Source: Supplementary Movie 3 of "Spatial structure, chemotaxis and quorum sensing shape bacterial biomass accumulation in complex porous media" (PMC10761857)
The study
The authors perfuse a PDMS microfluidic chip, 0.05 mm thick, with irregular solid grains separated by through-flow channels (transmitting pores, TPs) and side cavities (dead-end pores, DEPs). They ask how pore structure, flow, chemotaxis and quorum sensing through the signal AI-2 affect where Escherichia coli settles and grows.

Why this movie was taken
It covers the early period for wild-type E. coli MG1655, which is motile and makes and senses AI-2; a companion movie shows a ΔluxS mutant that cannot make AI-2. The chip was first filled with cells in motility buffer for about 2 h, then perfused with sterile M9 medium plus glucose (5 mM in the main experiments) at a constant 0.1 µL/min (mean about 20 µm/s), 37 °C. Single phase-contrast view; no fluorescent marker is shown. Drawn lines mark the DEP boundary (red) and TP boundary (cyan). Nominally one frame per hour; printed labels run from 1 to 19 h. No scale bar; flow direction is not stated.

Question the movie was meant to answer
How are the bacteria distributed between the dead-end pore and the neighbouring transmitting pore over the first 19 h of flow?

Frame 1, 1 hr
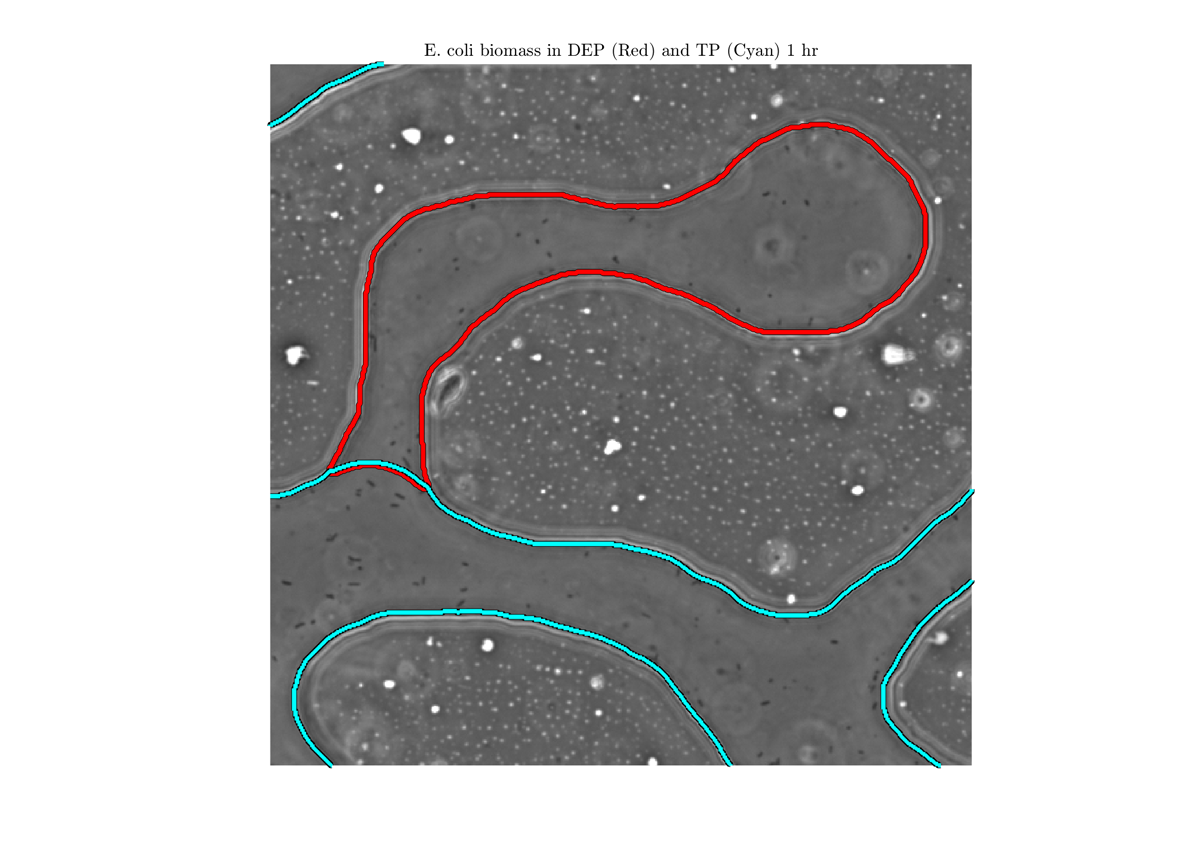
The system is a small population of motile E. coli in two connected habitats: a through-flow channel and a winding dead-end pore that opens onto it by a single mouth. Flow in the transmitting pore renews glucose and carries away unattached cells and secreted molecules. Inside the dead end, flow should fade within a short distance of the mouth, leaving diffusion and swimming to do the exchange. Glucose must therefore diffuse in, while daughter cells and AI-2 can linger. E. coli makes AI-2 through LuxS, and other work shows that it swims up AI-2 gradients using the binding protein LsrB and the receptor Tsr. A sheltered group could thus recruit more cells, and the experiment asks whether such retention, growth and attraction favour the dead end over the channel.

At 1 h the population is still sparse and has not clearly chosen a habitat. Single dark rods are scattered along the dead-end neck, in its bulb and through the transmitting pore, with no dense colony in either. They are probably survivors of the loading step, since fresh medium contains no cells. One still frame cannot separate swimmers from attached cells. The bright specks lie within the solid grains and are not bacteria.

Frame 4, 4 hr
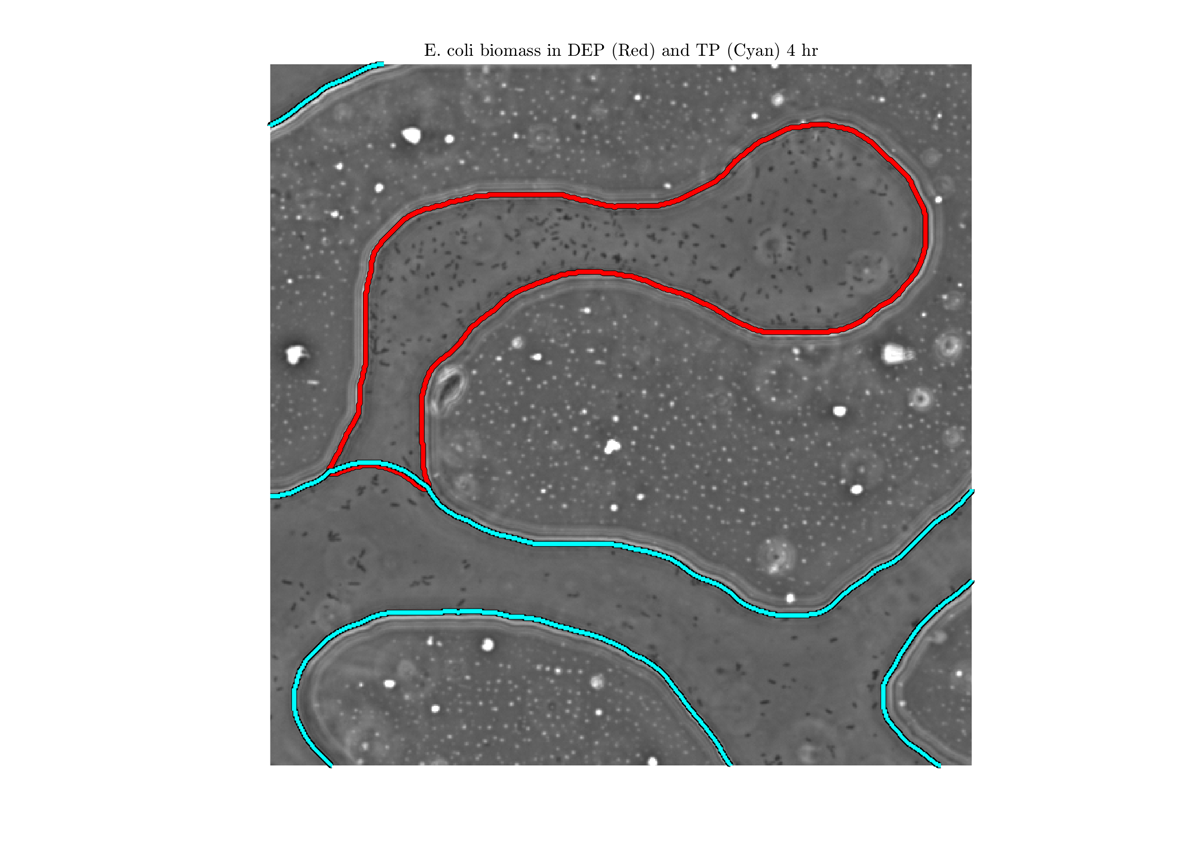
The dead-end pore is now retaining and multiplying its bacteria several-fold, while the transmitting pore gains much more slowly. Cells in the dead end rise each hour, roughly sevenfold from 1 to 4 h, close to one doubling per hour. They are densest in the inner neck and spread through the bulb, but stay sparse in the limb nearest the mouth, where exchange with the flow probably still removes them.

The rods remain mostly separate instead of forming tight microcolonies, and most are not where they were an hour earlier, so daughters probably swim or drift apart after dividing, although a minority hold their places. E. coli in glucose minimal medium typically doubles in about an hour at 37 °C, so growth with retention could explain much of this rise. Swimmers entering from the channel, drawn by AI-2 or not, could add to it, but hourly frames cannot separate the two.

In the channel, visible cells rise only about one and a half times. Most keep the same position from hour to hour, which shows that they are attached, so these founders are probably dividing in place. Glucose is renewed there, so the weak accumulation more likely reflects washed-away daughters than starvation.

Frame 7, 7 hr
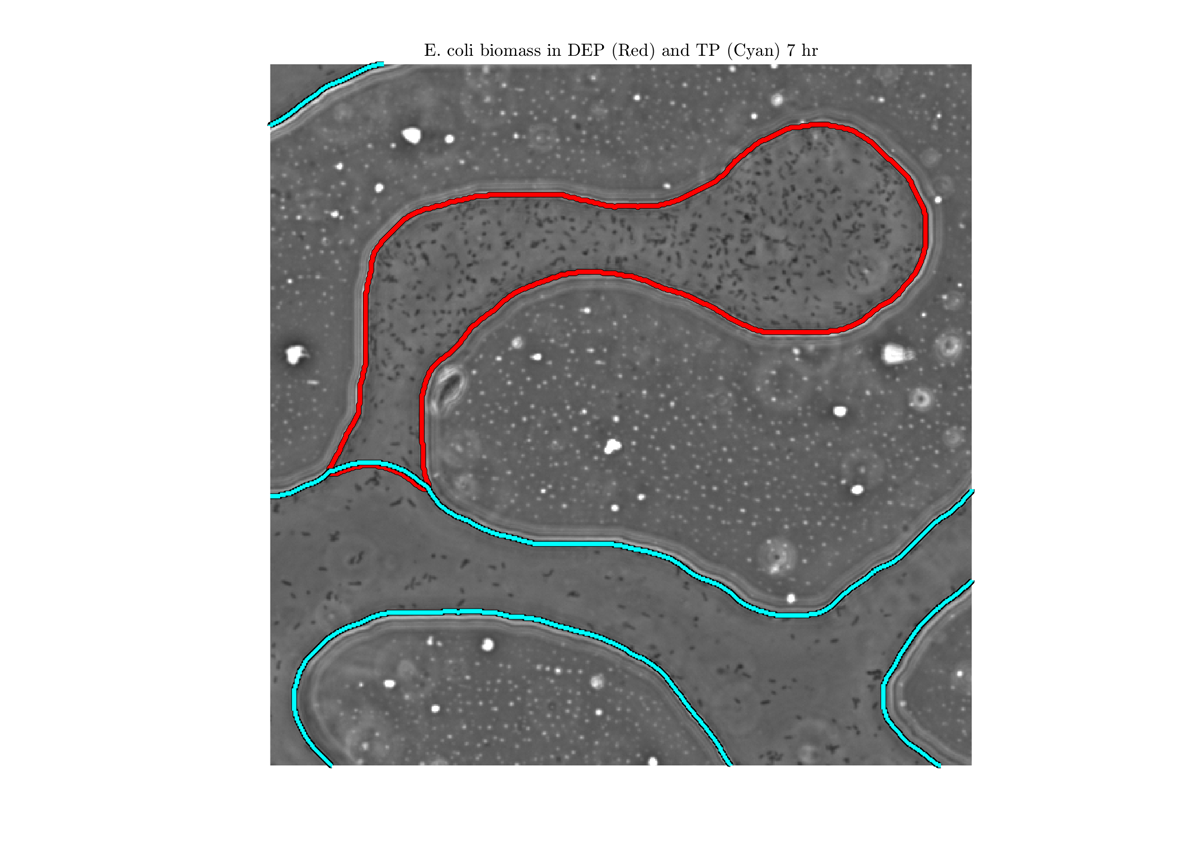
The dead-end population keeps growing, and its centre shifts from the neck into the closed bulb. Cells first thicken on the neck side of the bulb at 5 h, then fill it to the far wall by 6 to 7 h, when it becomes at least as crowded as the neck. The inner neck gains only about a third while the bulb about doubles, and the limb by the mouth stays comparatively sparse.

Visible cells in the dead end rise nearly twofold in three hours, far less than hourly doubling would give. Growth may be slower than that, or the mouth may still be losing cells. Loss there plus division inside could by itself make the closed end richest. AI-2 should also build up deepest, so attraction could steepen the gradient; only the ΔluxS comparison can test this. Net attraction to incoming glucose would favour the mouth instead, and the cells do not gather there.

The transmitting pore remains sparse but gains steadily, by about a third, as rods that keep their places are joined by neighbours. Attached cells are therefore probably dividing there, with most daughters still lost to the flow.

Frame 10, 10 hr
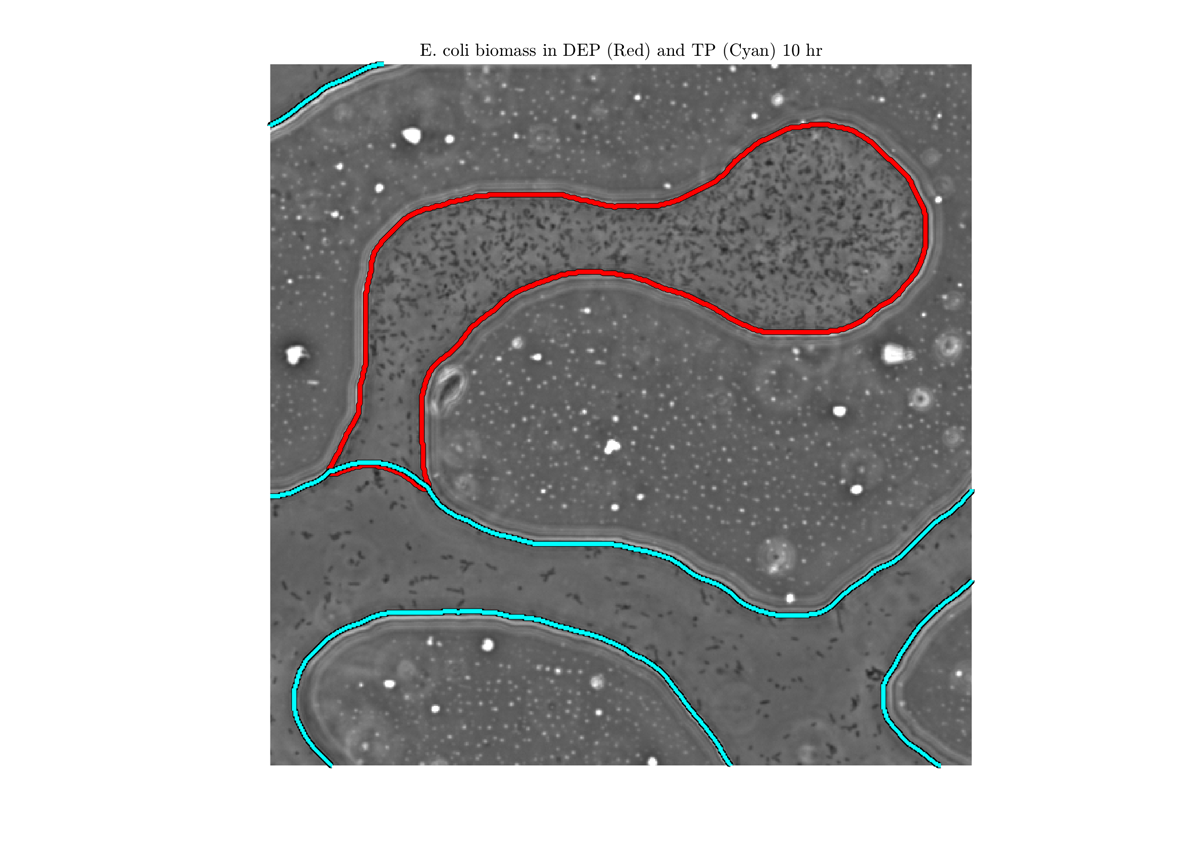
The dead-end population is still growing, and the crowded zone now reaches from the bulb back through the inner neck. Both regions thicken at every hour from 7 to 10 h and gain by similar proportions, so the bulb stays slightly the richer. The limb by the mouth gains less and its outer end almost nothing, a gradient that division inside plus loss at the mouth would sustain. Crowding in the bulb could also send swimmers into the neck by random spread, while AI-2 attraction would tend to hold them deep. Hourly frames cannot weigh these.

The visible gain, about a third in three hours, is still well below hourly doubling, though cells outside the focal plane are undercounted as they crowd. Glucose shortage in the bulb is possible but not shown, since cells there keep increasing.

The transmitting pore remains much sparser but gains by about a third to a half, at least as fast in proportion as the visible dead end. The cluster beside a grain has enlarged on the spot from a couple of rods seen hours earlier, and another is forming at the mouth, so attached cells whose daughters stay are the likelier source than trapped arrivals. Most offspring are probably still washed away.

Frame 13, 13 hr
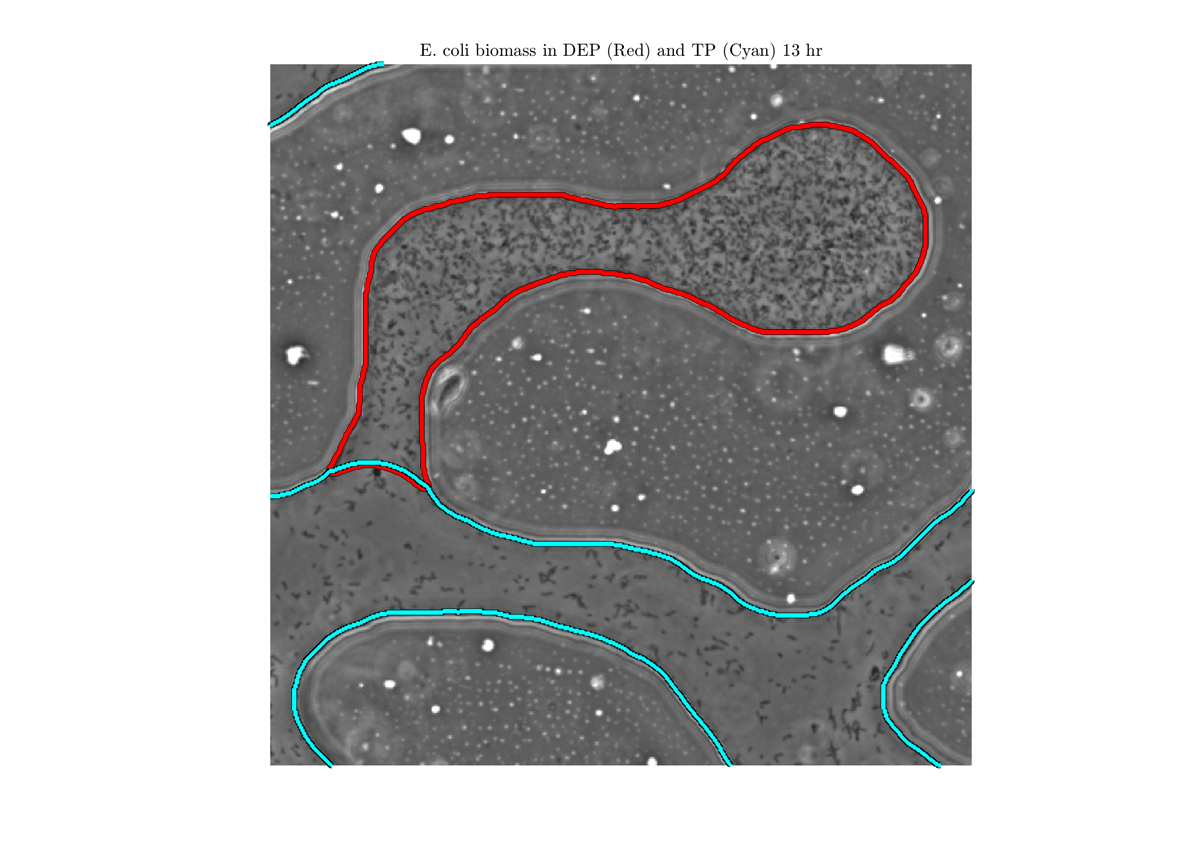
The dead-end population is still gaining biomass, but slowly. The bulb changes little by 11 h, then at 12 and 13 h its cells crowd until many overlap; the inner neck thickens too, and the limb by the mouth gains clearly but stays the sparsest part. Three hourly doublings would mean an eightfold rise, which is not seen, even allowing for undercounting of overlapping cells. Growth is therefore probably slowing, or escape through the mouth is offsetting more of it. Still, the crowded bulb shows no decline, so cells at the closed end are not being starved out.

The transmitting pore continues its steady gain, by about one and a half times, with more rods and short groups along its surfaces. Most rods hold their places from hour to hour, so these groups are attached parents with daughters that stay beside them. The cluster beside the grain shifts shape without a lasting gain or loss, probably because growth and shedding are close to balance there. Channel rods look longer than bulb cells, but they already did at 1 h, before feeding could have differed much. Rods lying flat on the surface beside tilted swimmers in the bulb could explain this at least as well as better feeding.

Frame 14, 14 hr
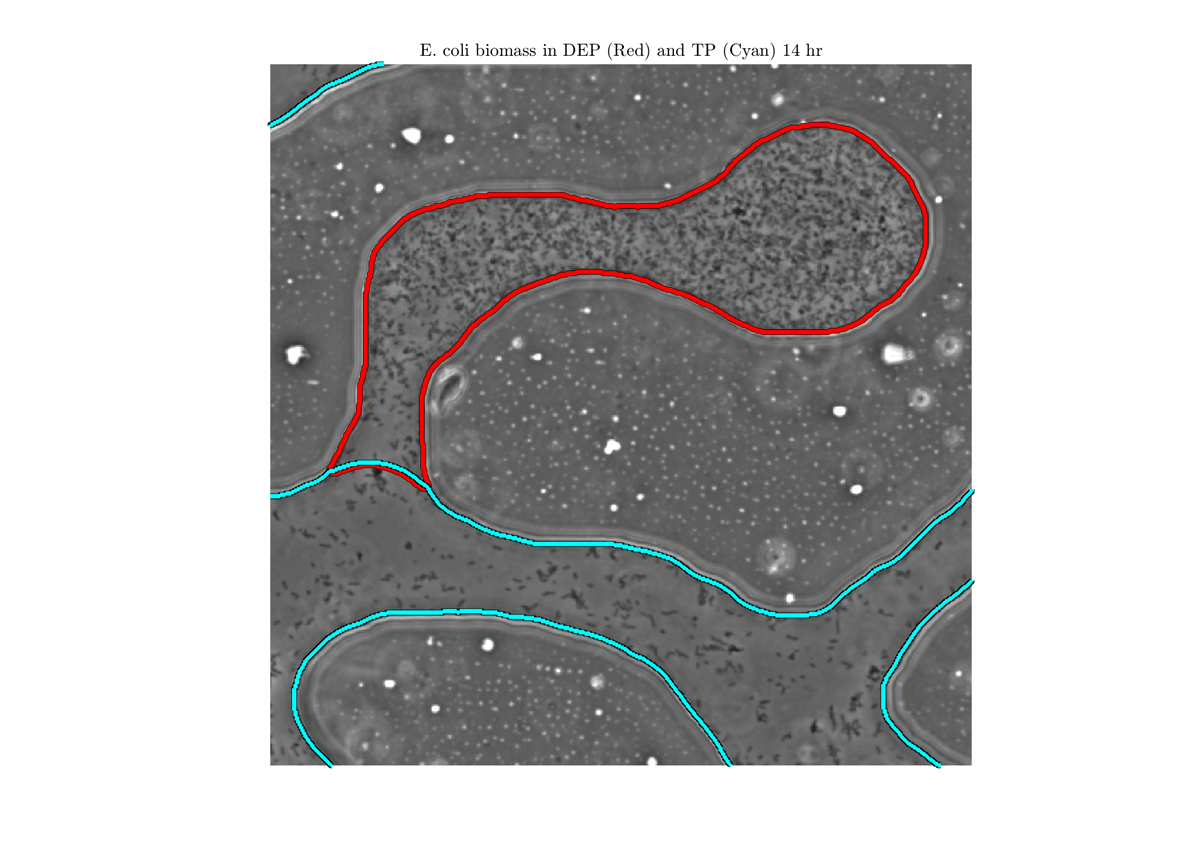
The dead-end population shows almost no net visible change this hour. Bulb and inner neck stay about equally full, the limb just beyond the bend gains slightly, and the outermost part near the mouth thins a little. A small hourly gain cannot be told from swimmers redistributing. The bulb and neck are now so crowded that overlapping cells hide further growth, so this is not evidence that division has stopped. Glucose shortage or crowding may be slowing them, but the movie does not report either.

A few darker clumps now stand out in the bulb. They may be early aggregates: in other work, chemotaxis to AI-2 enhances E. coli autoaggregation mediated by the adhesin antigen 43 [PMC5056481]. Chance overlap of swimmers would look the same, so the clumps must persist to count.

The limb by the mouth stays thinnest. The transmitting pore keeps its attached rods and short groups in place and gains slightly, as expected if surface growth exceeds detachment by a small margin.

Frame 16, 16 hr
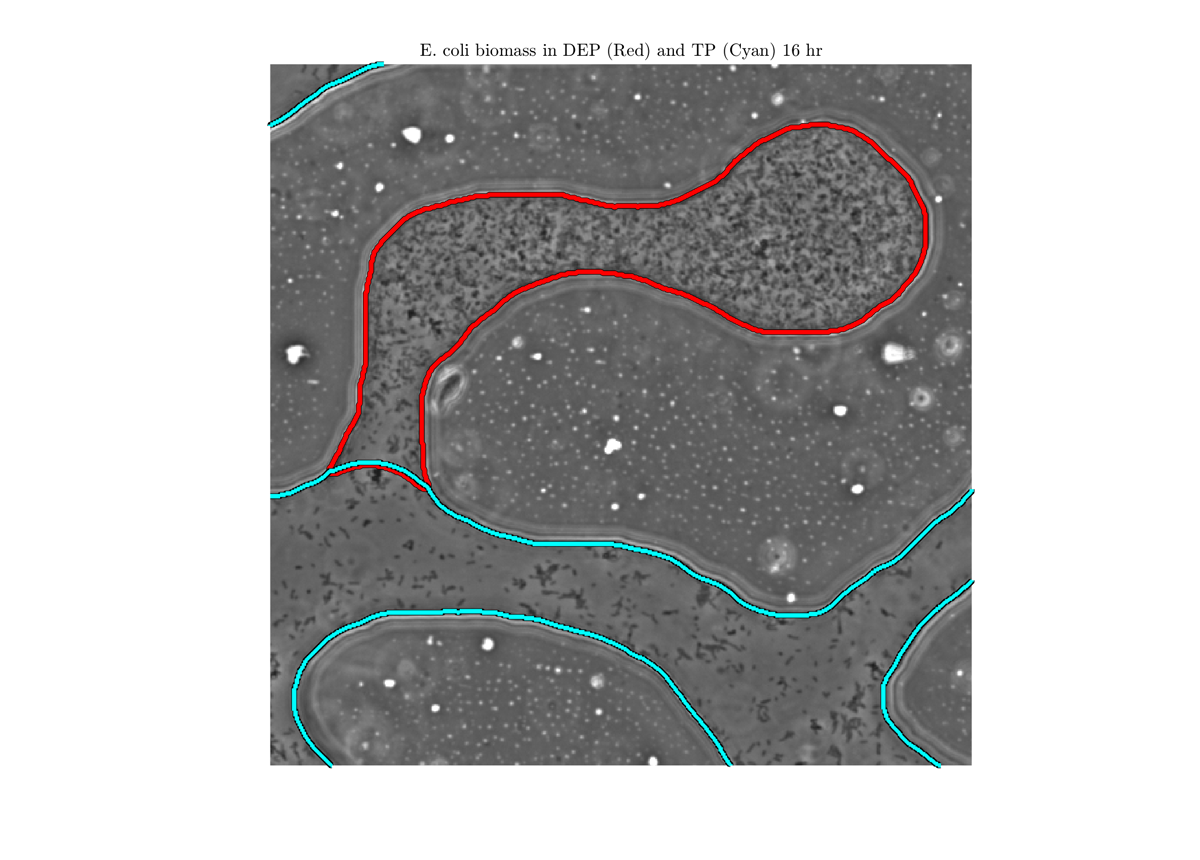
The dead-end population now gains visible cells mainly toward its mouth. Rods fill the bend and the limb beyond it more densely, and the outermost part also thickens, though it still thins at the mouth. The bulb and inner neck change little in view because their cells already overlap, so growth there could continue unseen. Cells near the mouth should get more glucose, so faster division there could drive this, as could swimmers spilling from the crowded interior. A denser interior supplying more cells would also push the front toward the mouth even if washout there is unchanged.

The dark clump seen in the bulb at 14 h is gone by 15 h, and other dark spots appear elsewhere at 16 h. This weakens the autoaggregation idea and favours passing overlap of moving cells.

The transmitting pore gains about 30% in two hours, with more short and branched groups along its surfaces, and the cluster at the mouth persists. Most rods stay where they were, so attached growth there outpaces detachment, although far below one doubling an hour.

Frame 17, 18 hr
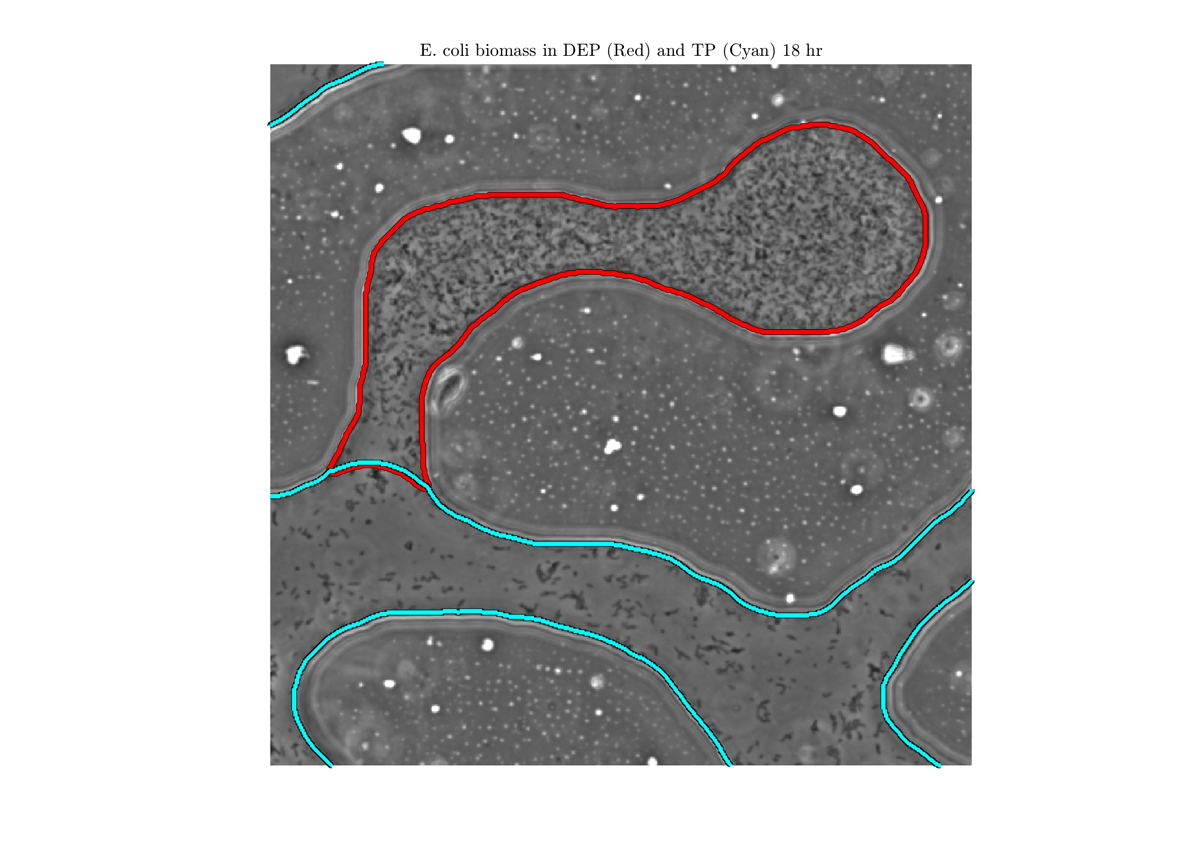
The population's state at 18 h is not actually shown. Every cell in both pores, including those free to swim in the dead end, sits exactly where it did at 15 h. Swimming, dividing bacteria could not return to one arrangement, so this is the 15 h picture under a later label. The apparent loss of the bulb's dark clump and loosening of the mouth cluster since 16 h only restore the earlier view and are not dispersal. The channel's apparent lack of gain has the same explanation.

This picture therefore gives no evidence that the bulb has reached a plateau or that detachment in the channel has caught up with growth. In the companion biomass movie of the wild type, a dead-end pore of the same shape gains about half again in signal between 16 and 18 h, most strongly in its limb and neck, while the part nearest the mouth stays lowest. The dead-end population was thus probably still growing and filling toward its mouth during this gap.

